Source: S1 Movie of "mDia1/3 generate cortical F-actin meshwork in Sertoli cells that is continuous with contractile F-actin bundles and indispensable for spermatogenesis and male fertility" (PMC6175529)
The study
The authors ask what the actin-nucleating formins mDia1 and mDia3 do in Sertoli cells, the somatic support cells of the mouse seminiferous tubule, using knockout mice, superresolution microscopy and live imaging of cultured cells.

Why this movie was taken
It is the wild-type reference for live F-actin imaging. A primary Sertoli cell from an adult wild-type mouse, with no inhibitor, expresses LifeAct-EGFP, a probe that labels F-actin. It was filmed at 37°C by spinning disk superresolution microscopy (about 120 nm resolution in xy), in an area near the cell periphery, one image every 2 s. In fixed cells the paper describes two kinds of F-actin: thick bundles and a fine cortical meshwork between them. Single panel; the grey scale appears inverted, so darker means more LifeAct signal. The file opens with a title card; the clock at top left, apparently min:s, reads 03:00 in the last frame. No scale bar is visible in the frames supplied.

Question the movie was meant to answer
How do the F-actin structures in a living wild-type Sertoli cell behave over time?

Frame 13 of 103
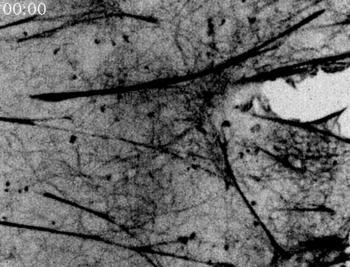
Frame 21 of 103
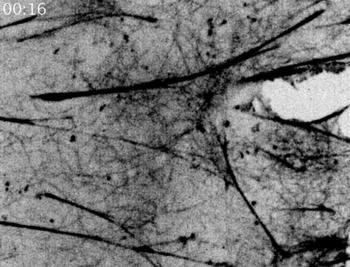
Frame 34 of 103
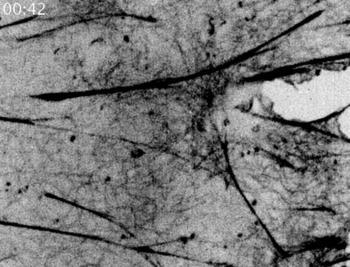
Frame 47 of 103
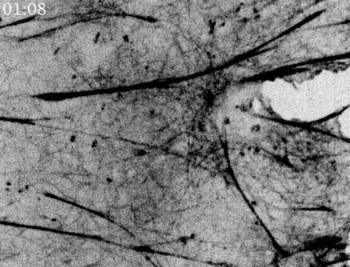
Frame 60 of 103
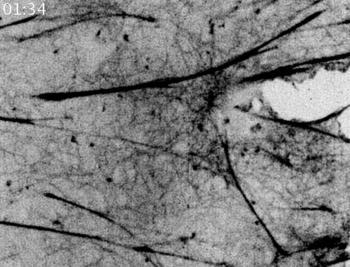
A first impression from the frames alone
The fine meshwork appears continuous with the thick bundles: bundles stay in place while the strands joined to them are replaced. Seen: fine strands splay from the upper side of the largest bundle, from the frayed upper end of the curved bundle and from the diagonal bundle throughout. Individual strands change over tens of seconds while the bundle paths hold. Known: formins, Arp2/3, myosin II and crosslinkers could link the two structures. Inference: the bundle may act as a lasting scaffold coupled to a renewable cortical network, so tension is kept while the cortex turns over. A projected crossing of two layers at different heights could look the same, and no lasting incorporation into a thick bundle is resolved.

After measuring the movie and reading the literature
Thick actin cables stay while nearby strands change
In one living mouse testis support cell, thick actin cables kept their positions for three minutes while most fine strands beside the largest cable changed, as the source paper already reports; the movie cannot show that the two are physically joined.

First, what is not shown. This movie cannot tell whether fine strands join the thick actin bundles or pass over or under them. My test, looking for strands that fluctuate together on both sides of the largest bundle, failed to detect modest crossing strands that I injected. Tests that could settle it, such as z-resolved imaging or photoactivation, cannot be run here. Everything below is one movie of one cell.

The contrast in stability is real. Of 14 elongated dark objects, 13 stay within one pixel sideways from start to end. The exception is a knot of mesh; the curved bundle moves by one pixel and changes appearance. The objects were chosen from the time average, which favours stable ones. Many bundle pixels are clipped to black (28% overall), so stable path does not mean stable content.

Beside the largest bundle, strands do change. One of eight crossings above it and none of six below it survive to the end. Survival above is 0.46 after 40 s and 0.12 after 160 s, near a chance level of 0.06. Yet over the whole field about half of the mesh pattern persists for 160 s, and four lines farther from the bundle kept 21 of 36 crossings, so 'replaced' fits this bundle's flanks better than the mesh at large. The curved and diagonal bundles show splayed strands by eye, but I did not count their turnover.

Is mesh beside a bundle unusual? Two measurements disagree. Correlation suggests that it lasts longer near bundles; strand counts at the largest bundle suggest that it lasts less long; the decay of the changing part is the same in the near and middle zones. I draw no conclusion.

The other movies opened offer no repeat: S2 is eight frames of a small crop and S5 a fixed cell.

The source paper already says both things. Its title says the mesh is continuous with the bundles; its text calls the bundles in this movie relatively static and the mesh extremely dynamic. Fig 4A shows a bundle end opening into mesh by N-STORM. The Discussion proposes that bundles are generated in the cortex. Later work describes stress fibres embedded in and made from the cortex in other cells.

The lasting scaffold that keeps tension is inference; no force or myosin was measured live. New here are only a few lifetimes from one cell.

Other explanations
1. Projected crossing of separate layers, as the main account of the contacts along bundle sides (about 15%). For: single-plane imaging and clipped bundles. Against: the N-STORM bundle end in Fig 4A. The movie does not decide.
2. Haze, clipping or noise as the whole explanation (about 5%). For: 28-46% clipped bundle pixels; mean darkness falls smoothly from 148 to 115 over 35 px from the bundle, and the sharpening filter can distort strands near a bundle. Against: discrete strands recur over frames, and flank survival starts far above chance (0.71 against 0.17 at 10 s).
3. LifeAct altering actin: not testable in this movie. Fixed-cell images without reliance on LifeAct show both structures.

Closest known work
Nearest, opened: PMC6175529 itself: same cell type, movie and two claims. Left as new: only my survival and correlation numbers, from one cell.
PMC7877910 (eLife 2021; opened in passages): stress fibres embedded in, and assembled from, the cortex in U2OS cells and fibroblasts; it cites Vignaud et al. 2020 (not opened) for a mechanical continuum. Same architecture, other cells; no long-term bundle and flank survival comparison in the passages read.
PMC5708734 (PLoS One 2017; opened in passages): LifeAct superresolution of stress fibres, thin mesh and clusters in NRK cells; its subject is clusters.
PMC11524191 (Sci Adv 2024; not opened): cortical actin made by mDia1/3 in fibroblasts.

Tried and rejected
Joining against crossing: correlated fluctuation of collinear segments on both sides of the largest bundle. Points: nothing above null, even in bare mesh. Lines: fraction with r>0.4 was 0.024 at the bundle (rolled 0.024-0.038) and 0.049-0.060 in mesh (rolled 0.026-0.043). Forty injected crossings raised the bundle value to 0.036 at amplitude 15 (inside the null range) and 0.069 at amplitude 30. Too weak to count either way.
My earlier idea that bundles protect nearby mesh: dropped, since the strand counts point the other way.
Ridge response by distance: dropped, filter suppressed beside the bundle. Bright-hole control: dropped, slow background change dominates.

